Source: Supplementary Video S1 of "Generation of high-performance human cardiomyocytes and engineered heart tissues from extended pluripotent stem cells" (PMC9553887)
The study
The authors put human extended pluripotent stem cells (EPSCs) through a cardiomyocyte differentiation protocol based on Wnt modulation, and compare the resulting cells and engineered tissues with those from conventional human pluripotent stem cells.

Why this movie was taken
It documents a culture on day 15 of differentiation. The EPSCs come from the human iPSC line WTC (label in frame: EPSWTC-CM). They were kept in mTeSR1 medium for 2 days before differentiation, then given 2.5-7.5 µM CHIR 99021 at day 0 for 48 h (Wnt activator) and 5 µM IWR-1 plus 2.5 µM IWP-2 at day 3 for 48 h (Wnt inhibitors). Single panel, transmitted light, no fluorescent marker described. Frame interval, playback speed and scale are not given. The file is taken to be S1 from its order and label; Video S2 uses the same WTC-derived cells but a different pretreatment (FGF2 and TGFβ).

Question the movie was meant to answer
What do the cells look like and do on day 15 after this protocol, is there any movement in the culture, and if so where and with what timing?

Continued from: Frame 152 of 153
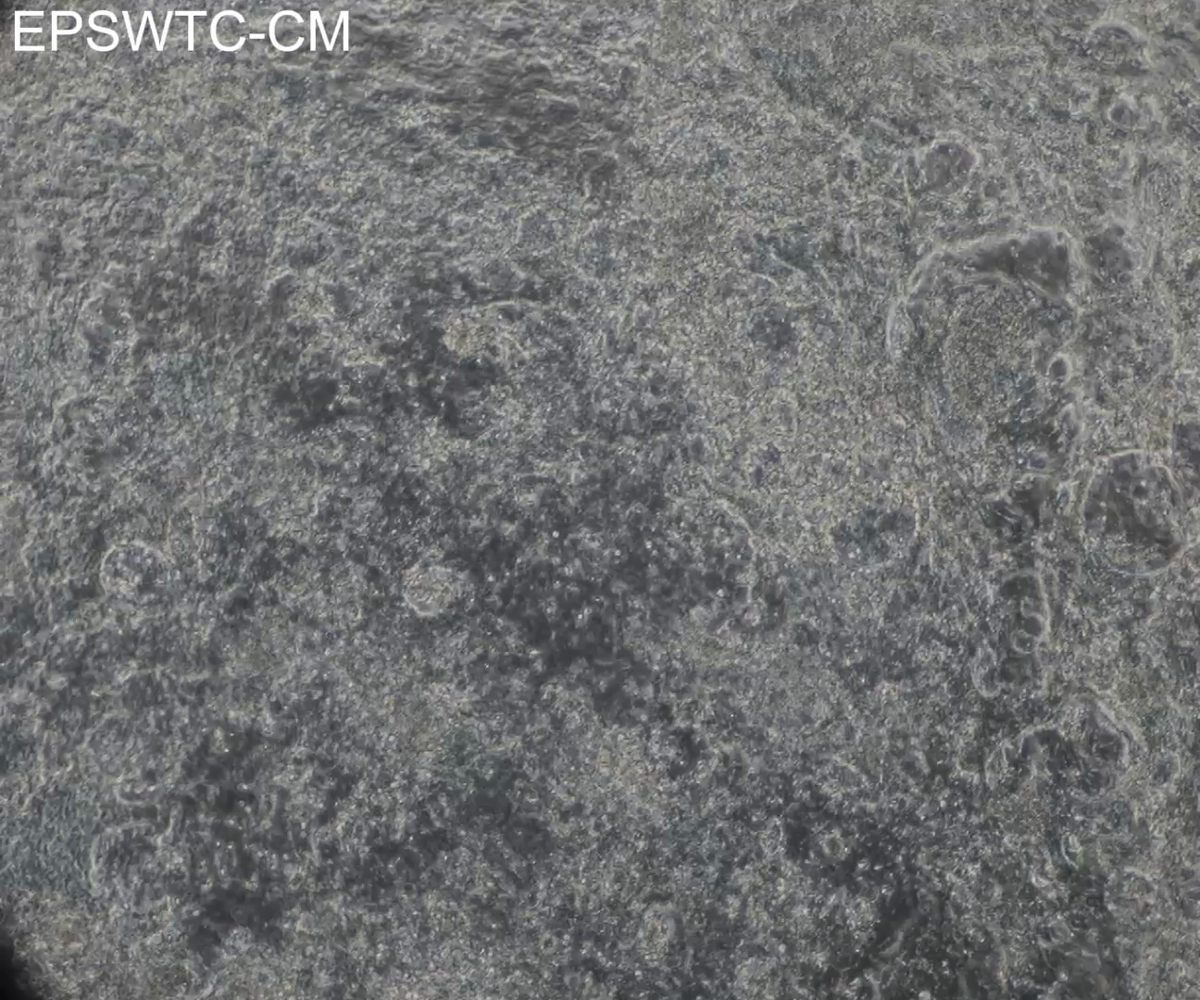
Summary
By day 15 the EPSC-derived cells form a dense, uneven sheet that beats spontaneously as a travelling wave of contraction. In known cardiomyocyte biology, an action potential admits calcium, the sarcoplasmic reticulum releases more, and myosin pulls on actin; gap junctions spread excitation, then calcium removal allows relaxation. The movement here fits that cycle. Each beat enters on the vesicle side, near the folded structure, then shortens the vesicle region, the central cluster, the dark area, the curved border and the patch beyond it, in that order. Using the second beat as an example, these regions are most shortened near frames 21, 25, 30, 33, 38 and 42. Each loses about 4% of its area, and the fold region and the far patch 8 to 9%. Locally, shortening takes about three frames and release five or more. The cluster becomes round while its own tissue is shortened and elongated when it rests, and it swings toward whichever neighbour is contracting. The large cysts hardly deform, which argues against stage drift.

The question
The movie answers it well for movement and timing, and only indirectly for cell type. The cells form a nearly confluent, probably multilayered sheet with domes or cysts. Most of it beats, most strongly near the fold and in the patch beyond the curved border, and least around the cysts. Frames 21, 30, 33 and 42 show the contraction at four successive places. Six waves cross the centre, with half of the cluster's swing complete near frames 4, 31, 58, 85, 109 and 133, and a seventh is entering at the end. The interval is 26.8 frames and hardly varies; the last two look shorter because about five frames' worth of images is missing near frames 108 to 112. Beat strength is also constant. Without a frame interval there is no rate in beats per minute. Without markers, the movie supports cardiomyocytes but does not prove identity, purity or the advantage of EPSCs.

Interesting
First, the contraction needs about 21 frames to travel from the fold to the far patch, nearly 80% of a beat, so one wave enters before the last has gone. My confidence in this is high. The WTC-derived culture of Video S2 also contracts as a travelling wave. Immature excitability, sparse gap junctions or coupling to non-muscle cells could slow it: conduction in other human stem-cell-derived cardiomyocytes rose from about 35 mm/s at day 18 to 120 mm/s at day 28 [PMC5339708], and myofibroblasts slow it in rat monolayers [PMC10920281]. Mechanical order need not match electrical order exactly [PMC7511828], so voltage or calcium mapping with a known scale and frame rate is needed.

Second, the source lies at or beyond the vesicle side of the visible area. A pacemaker group or a circulating wave would both give this steady rhythm. My confidence is low for either; a wider calcium map would show a focus or a loop, and pacing could reset or stop it.

Third, strongly contracting tissue adjoins cysts that change area by about 1% or less. They may be non-cardiac, or simply anchored. I am confident of the difference in deformation but not its cause; calcium imaging followed by troponin T and epithelial staining of the same field would separate these.

